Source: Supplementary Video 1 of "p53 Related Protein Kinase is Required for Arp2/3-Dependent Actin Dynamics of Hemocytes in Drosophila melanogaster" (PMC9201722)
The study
The authors take hemocytes (motile immune cells) from third-instar Drosophila larvae, let them adhere to glass coverslips in primary culture, and ask whether Prpk has a role in cell shape, membrane protrusions and actin filament dynamics. They use RNAi and other genetic changes driven in hemocytes.

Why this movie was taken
It is the control for live films of cells with altered gene expression. It shows one representative control hemocyte (Cg-Gal4> LifeAct-GFP), with no RNAi, after about 75 min in culture. LifeAct-GFP labels filamentous actin and is shown in greyscale, brighter where there is more signal. Single panel, confocal, 100x objective, in the plane where the membrane extension was largest. The legend says one frame every 8 s for about 12 min, but the printed clock (labelled min) runs from 00:00 to 16:56 over 80 frames, so the true interval is uncertain. Scale bar 5 µm.

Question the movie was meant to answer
How do the actin signal and the cell edge behave over time in an unmanipulated, adherent hemocyte?

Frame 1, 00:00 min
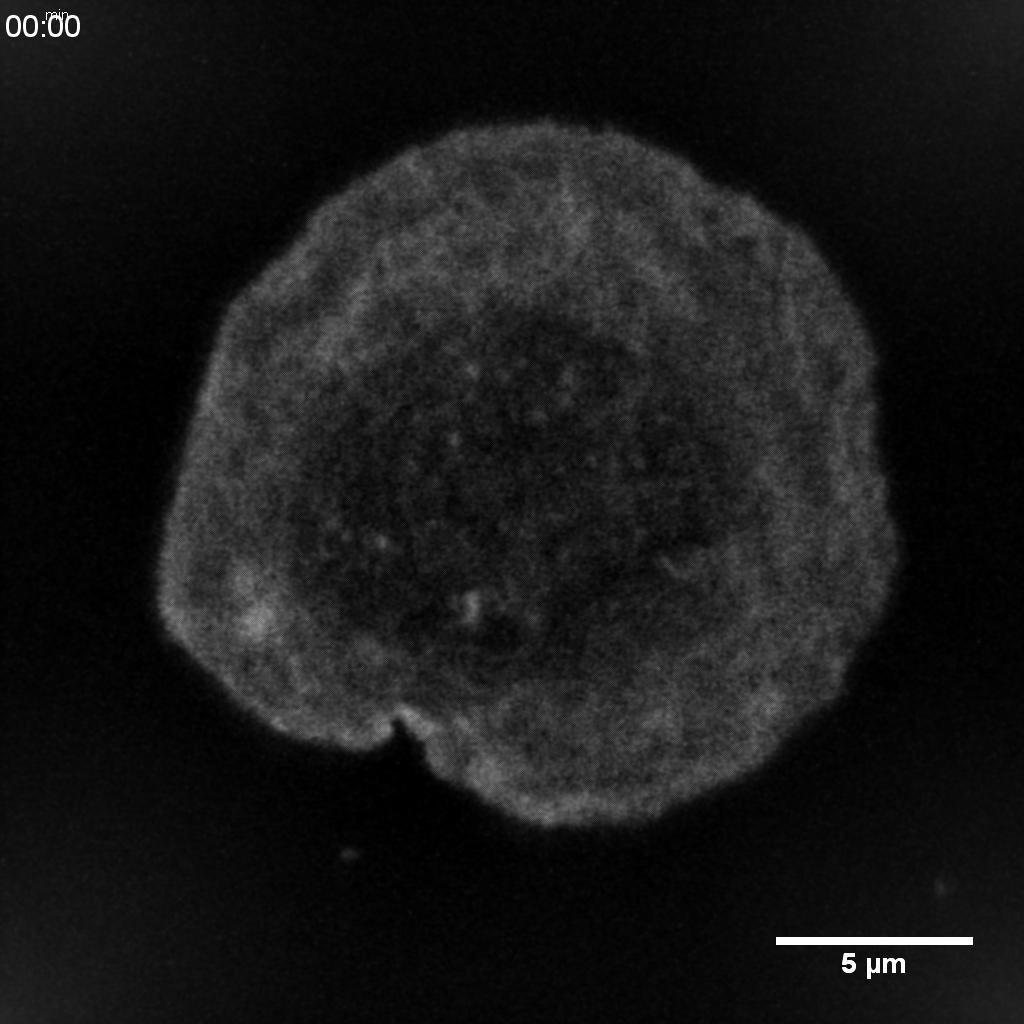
This hemocyte, most likely a plasmatocyte, the macrophage-like majority of larval blood cells, has spread on glass into a disc about 18 µm across, with no obvious front or rear. In spread fly hemocytes and related cell lines, Rac and the SCAR/WAVE complex activate Arp2/3 at the edge. The resulting branched actin pushes the membrane outward, while polymerization against the membrane and myosin II pulling carry the network inward, where cofilin helps disassemble it. The edge's position depends on the balance between assembly and this retrograde flow. LifeAct-GFP reports where filaments are, so the movie can test how that balance plays out without RNAi, as the baseline for altered cells.

The cell already has a broad peripheral lamella, where LifeAct forms a meshwork with faint arcs parallel to the edge, possibly ruffles or compressed filament bundles. The signal drops in the centre, probably because the nucleus and organelles exclude filaments from this plane; the few puncta there could be endocytic or adhesion-related actin. The margin is smooth and lacks filopodia, except for one sharp cleft lined with denser actin. This may be a local retraction or a gap between two advancing lobes. A single frame cannot show which, nor whether the edge is moving.

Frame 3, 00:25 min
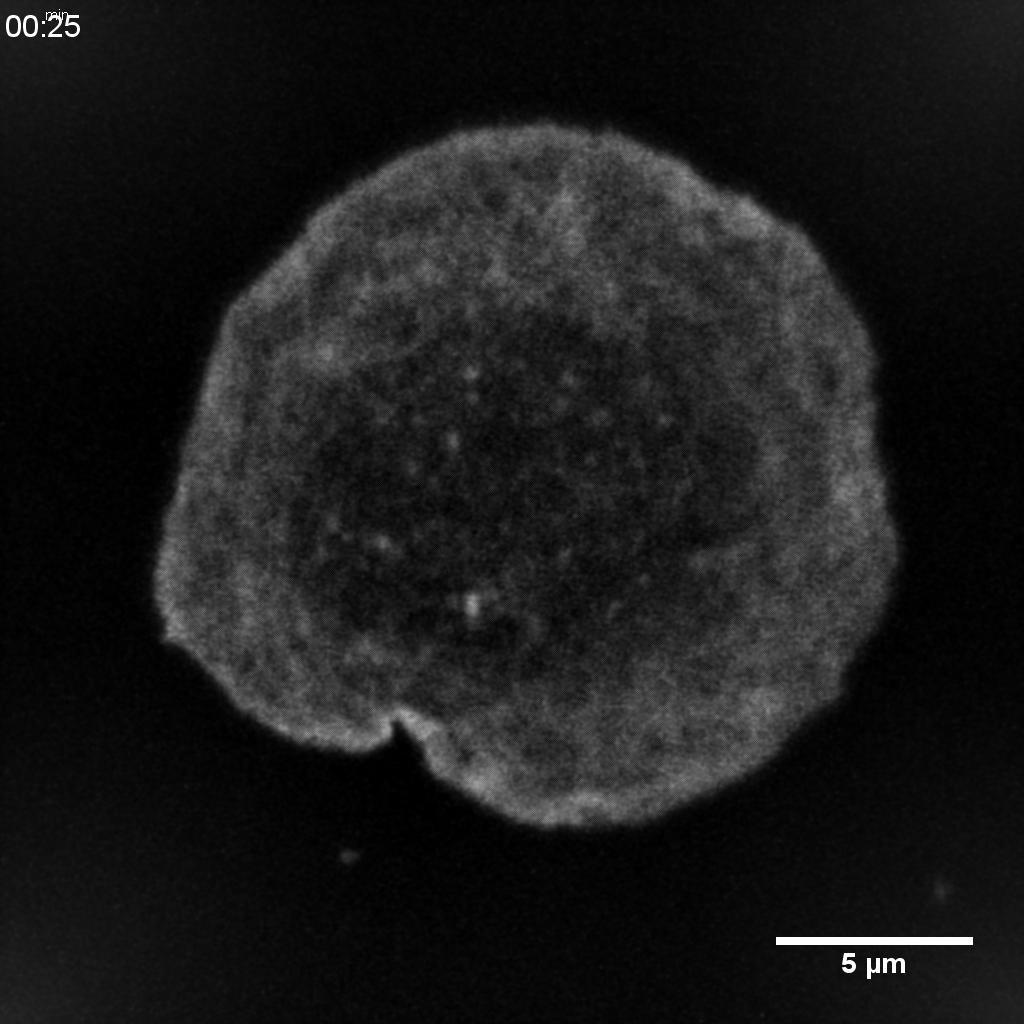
The hemocyte holds its outline, but this opening interval says little about how fast its actin turns over. The film appears to be a running average of several frames that wraps around its ends, so the opening frame mixes in signal from the close of the recording. A dense patch behind the lobe beside the cleft fades by 00:25, and the rim seems to thicken on the shoulder opposite the cleft and along the flank. Mixing alone could produce both changes, so neither shows assembly or disassembly within seconds.

By 00:25 the mixing has gone, and LifeAct marks a dense, nearly continuous rim, as expected where Arp2/3 builds branched actin against the membrane. The margin is smooth except at the cleft and at a small pointed corner on the cleft-side flank. Several central puncta stay in place between 00:12 and 00:25. That fits substrate-anchored actin somewhat better than brief endocytic bursts, although averaging over tens of seconds would hide very short ones. The cleft neither closes nor deepens, so its origin remains open.

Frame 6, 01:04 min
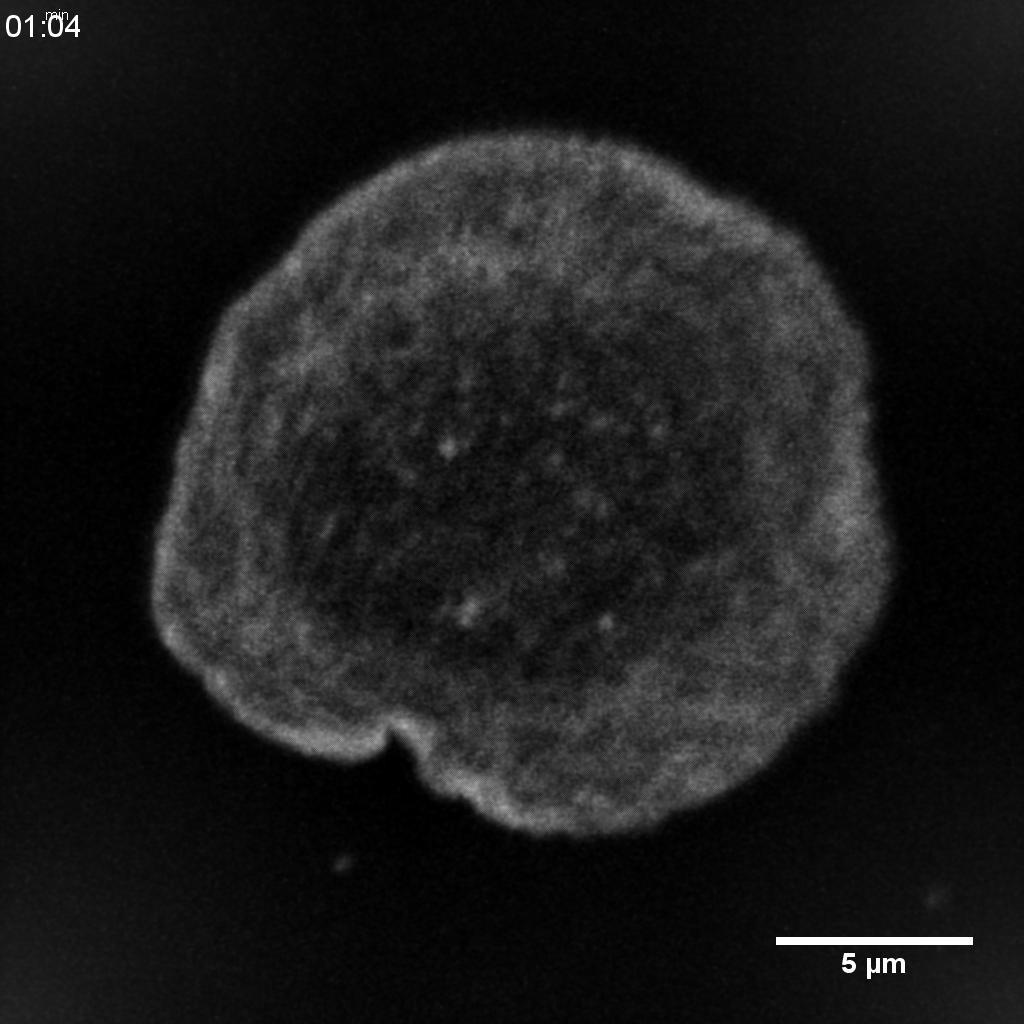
The hemocyte keeps its overall footprint while remodelling short stretches of its edge, so local assembly and retraction still roughly cancel across the cell. Its slight displacement is shared by debris on the glass and is therefore stage drift, not migration. Between 00:38 and 00:51, the pointed corner on the cleft-side flank rounds off, probably as a small protrusion collapses or is pulled in. Beside the cleft, the edge becomes scalloped by a bulge of only a few tenths of a micrometre, while LifeAct forms a smoother, more continuous rim along the neighbouring lobe. The cleft tip itself does not advance or retreat, which suggests a persistent gap or pinned edge instead of an ongoing retraction.

Arcs sharpen along the flank, consistent with filaments gathering into bundles or folds, although focus may contribute. Two central puncta persist, but others fade and a new one appears by 00:51. Central actin is therefore probably mixed: some anchored or long-lived, some turning over within tens of seconds, perhaps at endocytic sites.

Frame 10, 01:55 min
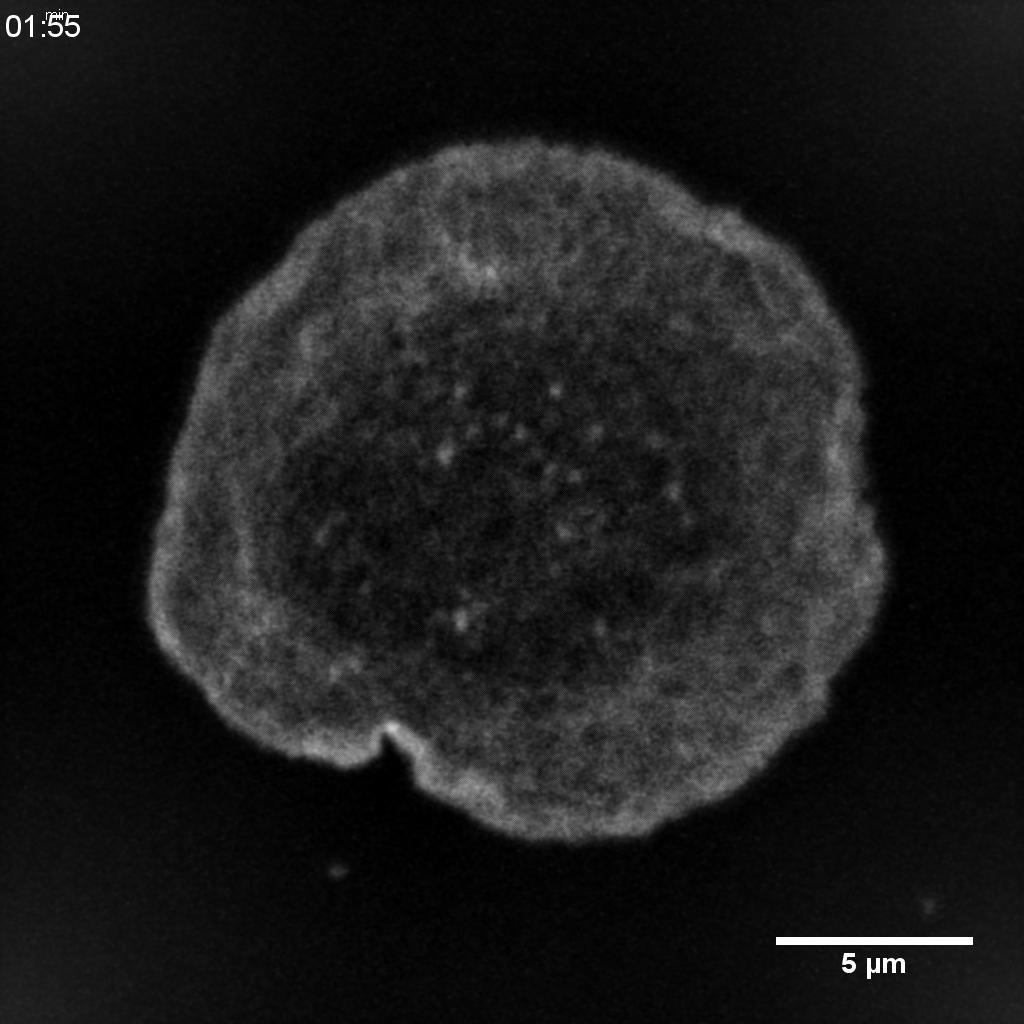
The hemocyte now concentrates rim actin into short segments without expanding, so the edge is probably controlled locally instead of around the whole cell. On the shoulder opposite the cleft, a diffuse rim condenses into a dense segment and a small step forms in the margin by 01:42. The adjoining flank also gains a dense, scalloped stretch. Small ruffles, or network compressed where protrusion stalls, could explain both. Just behind the shoulder, a thin oblique line appears around 01:30 and sharpens by 01:42, probably a filament bundle or membrane fold.

A patch at the lamella's inner border tightens by 01:30 and persists, so some actin there stays concentrated for tens of seconds. Centrally, the two long-lived puncta remain, while others brighten and persist across frames. Lasting structures would look like this, but stage drift also slows here, which reduces smearing of small spots in the averaged frames. The puncta therefore give only a weak argument against brief bursts. Beside the cleft, the scalloped bulge smooths into a thicker rim. The tip gains actin but barely moves, supporting a pinned edge.

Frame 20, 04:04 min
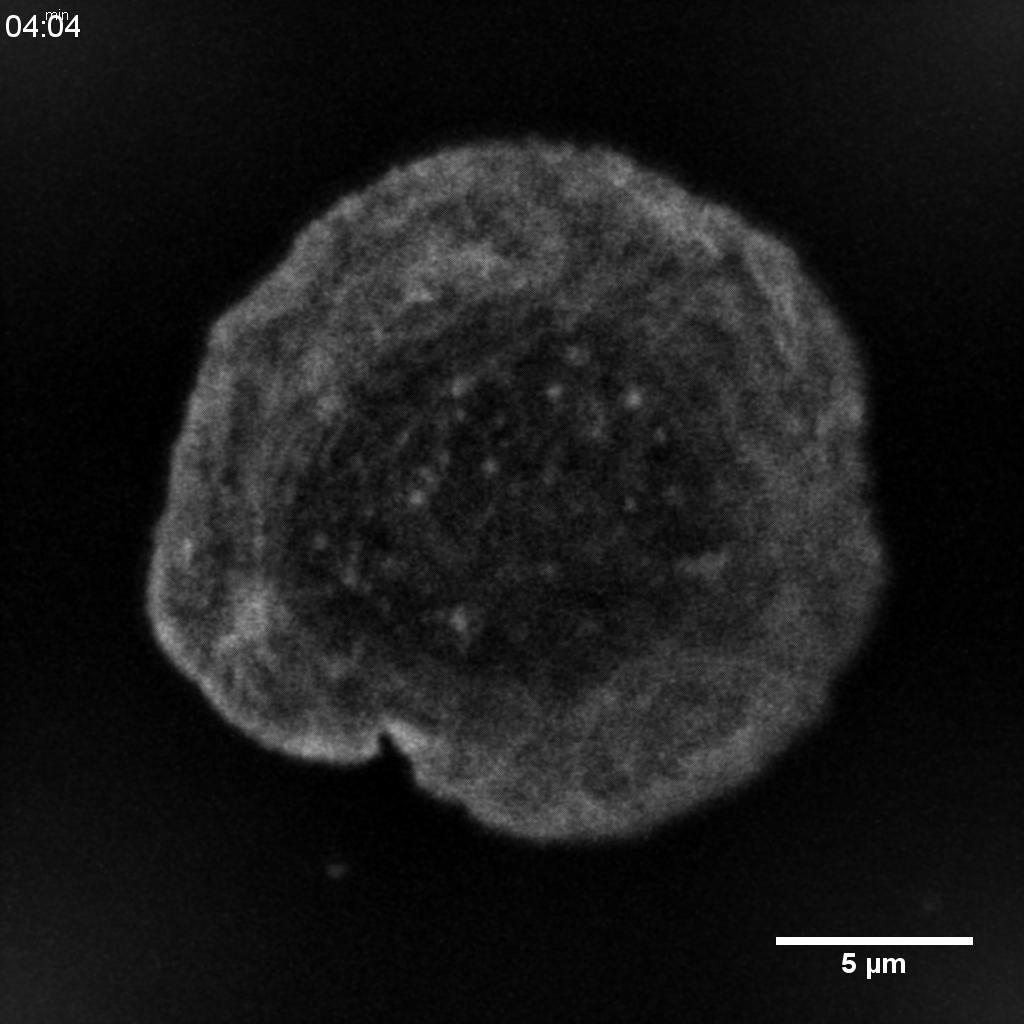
The hemocyte carries lamellar actin slowly toward its centre while the outline stays within about 0.1–0.2 µm, so filaments are being moved and rebuilt without net spreading. Along the cleft-side flank, LifeAct forms bands parallel to the edge that move inward by about 0.4–0.6 µm over these two minutes. Across the cell, a rim segment thickens around 02:34–03:00, then peels away from the edge and travels inward at roughly 0.3 µm/min as its small corner rounds off by 04:04. It is this band that forms the curved lamellar border. In spread mammalian cells, the inner lamella flows inward at 0.05–2.5 µm/min, slower than the peripheral lamellipodium (PMC2535565). Myosin II pulling on such a slow zone would fit, but inward-moving ruffles could look similar and myosin is unlabelled.

On the opposite shoulder the edge step smooths out. The first thin oblique line fades by about 02:21, and a thicker one forms nearer the edge from 02:47, so such lines are probably renewed. A dense node gathers behind the lobe beside the cleft by about 03:25 and does not follow the inward movement.

Several central puncta persist while others vanish or appear, supporting mixed lifetimes. The cleft stays in place although its tip loses actin, so a lasting dense lining isn't needed to hold it open.

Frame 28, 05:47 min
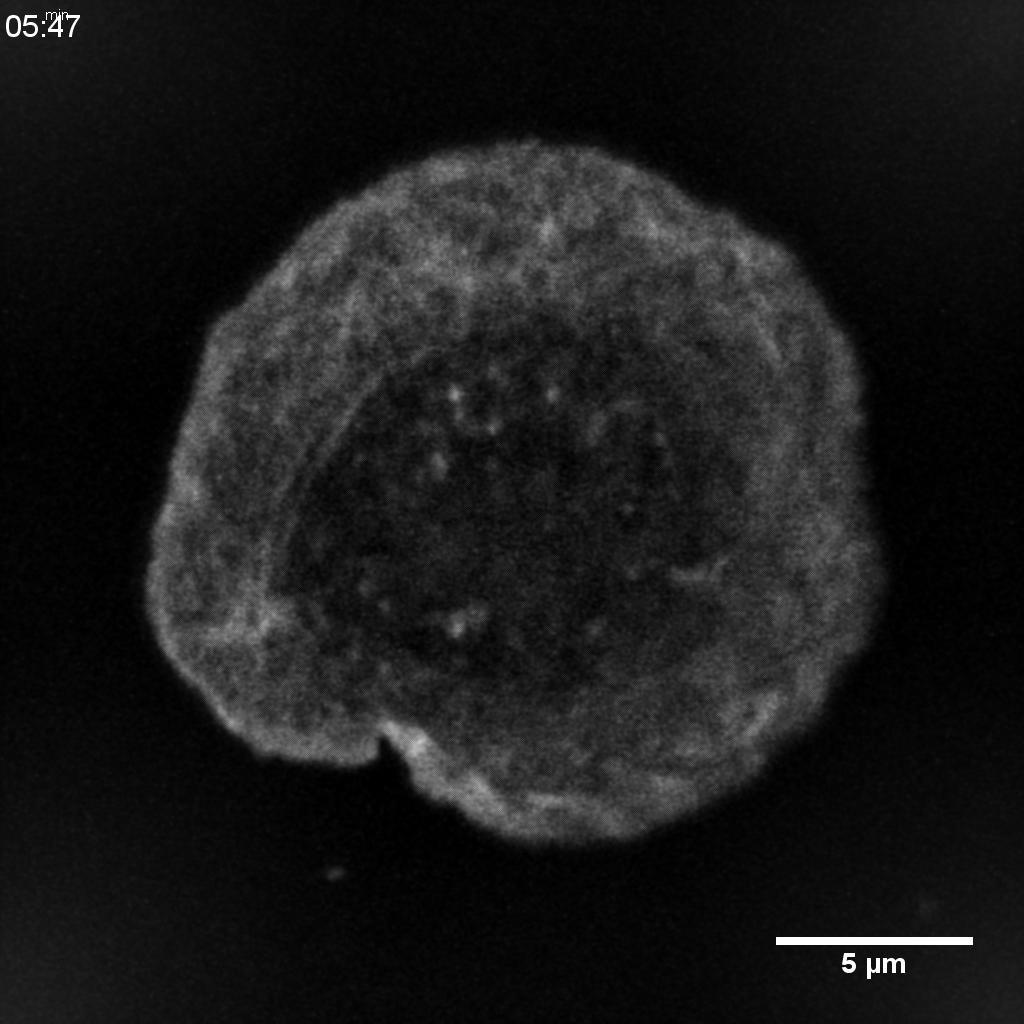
The hemocyte consolidates its inner lamella into a transverse arc that keeps moving inward. Along the cleft-side flank, several diffuse strands give way by about 05:34 to a fine, nearly continuous line bordering the actin-poor centre and ending in the dense node. This arc travels inward by about 0.4 µm, roughly 0.2 µm/min, as in the previous minutes. Myosin II probably helps gather and pull such arcs, although a membrane fold remains possible. Lamellar actin in migrating embryonic fly hemocytes flows at 3.2 ± 1.8 µm/min (PMC4398973), so these bands are either in a much slower zone or are structures that filaments pass through; flow that fast would be smeared out in this time-averaged film. The node loosens into strands reaching toward the edge but moves by only 0.1–0.2 µm, so it is probably anchored or continually replenished.

Actin returns to the cleft, but mainly on one wall: that lip thickens from about 04:43, and the enrichment spreads along the neighbouring rim by 05:34. Short dense ridges, probably ruffles, form farther along that margin as the broad curved border disperses. The outline barely changes, so this assembly still yields no net protrusion. Centrally, a few puncta persist while another prominent one is lost.

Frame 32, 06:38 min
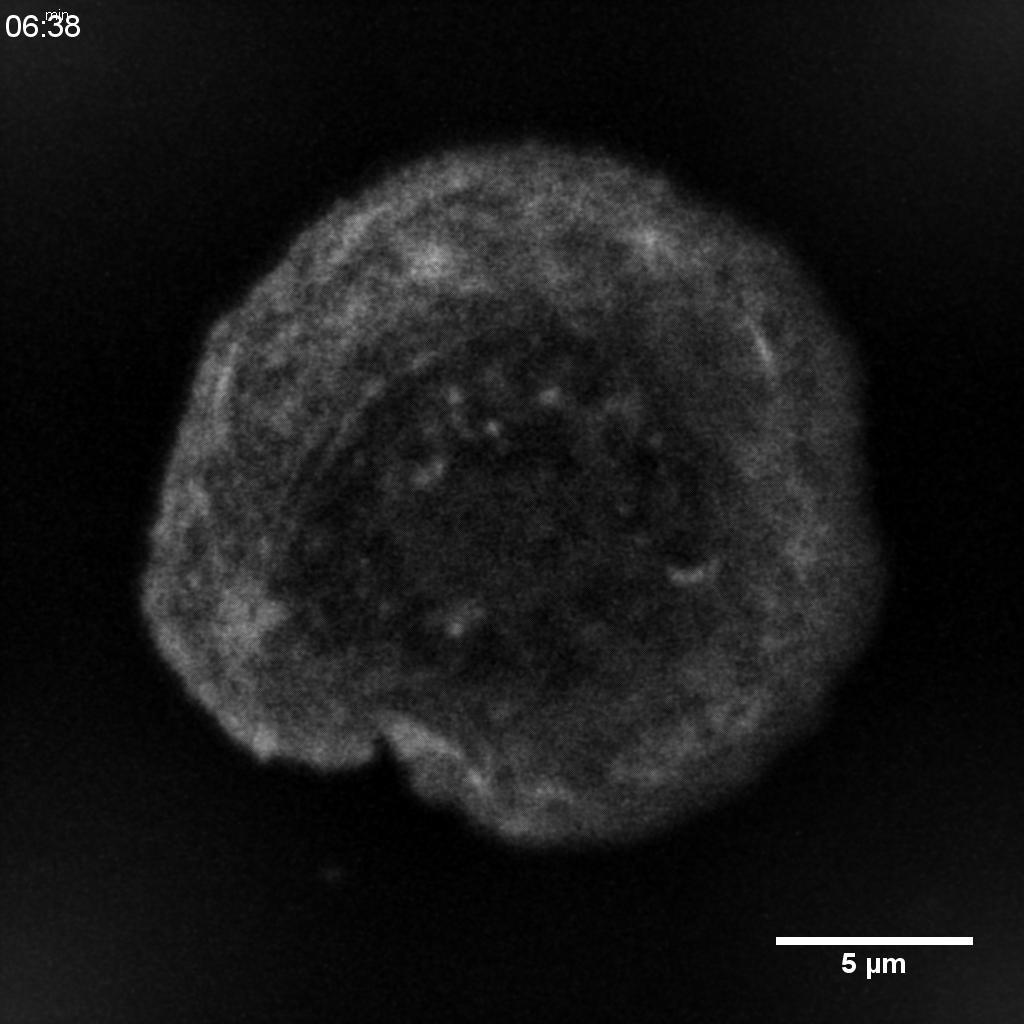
The hemocyte lets narrow actin ridges separate from its edge and move inward, while the imaging plane begins to rise off the glass and changes which part of the cell is seen. Particles on the glass fade and the margin blurs from about 06:00, first on the side farthest from the cleft, and a faint disc, probably the nucleus, appears in the actin-poor centre. The outer lamella dims in step, so this dimming, the weakening of the transverse arc and the spreading of the node into a diffuse patch cannot be taken as disassembly. The sharpening of the oblique line on the opposite shoulder may likewise mean that it lies on the upper side of the cell.

Position is more informative than intensity. On the cleft-side flank, a new line separates from the rim by about 06:13 and lies about 0.3 µm farther in by 06:38. At the thickened cleft lip, dense actin narrows into an oblique ridge that moves inward by about 0.2 µm, with a dimmer fringe left outside it. Inward flow behind a held edge, or a ruffle folding back, would fit; the cleft remains open.

Centrally, a branched streak compacts into a crescent that persists, perhaps actin partly enclosing a vesicle.

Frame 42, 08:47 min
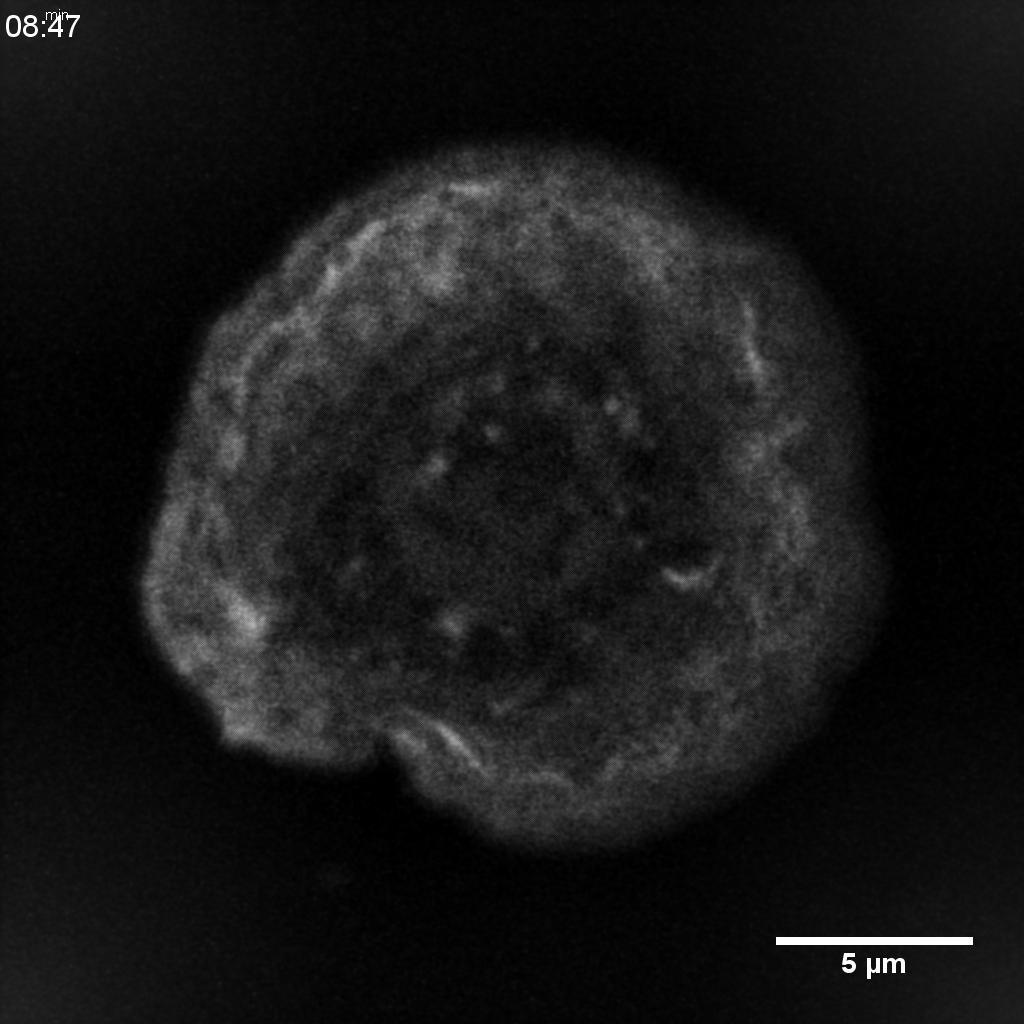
The hemocyte keeps moving ridges of actin inward from an edge that stays put. The short line behind the cleft-side flank lengthens and joins neighbouring strands by about 07:43, making a nearly continuous, kinked border. By 08:47 this border has moved inward by about 0.5 µm and is breaking into segments. The ridge behind the cleft lip and the oblique line on the opposite shoulder each move in by about 0.35 µm. These speeds, about 0.15–0.25 µm/min, match those of the arcs seen before the focus rose, so slow centripetal transport of bundles, perhaps driven by myosin II, remains likely. Membrane folds moving back over the upper surface would look similar, and part of the shift may come from sectioning a sloping surface a little higher.

The dim fringe outside the border is largely the lamella going out of focus: particles on the glass fade further and the probable nuclear outline becomes visible. It therefore does not show that the edge has lost its filaments.

The innermost arc fades further, whereas the node condenses again from about 07:20 and is smaller and denser by 08:08; loosening and refocusing could both contribute. A small corner sharpens on that lobe. Centrally, a streak compacts into a punctum and the crescent persists for over two minutes, too long for a typical single endocytic actin burst.

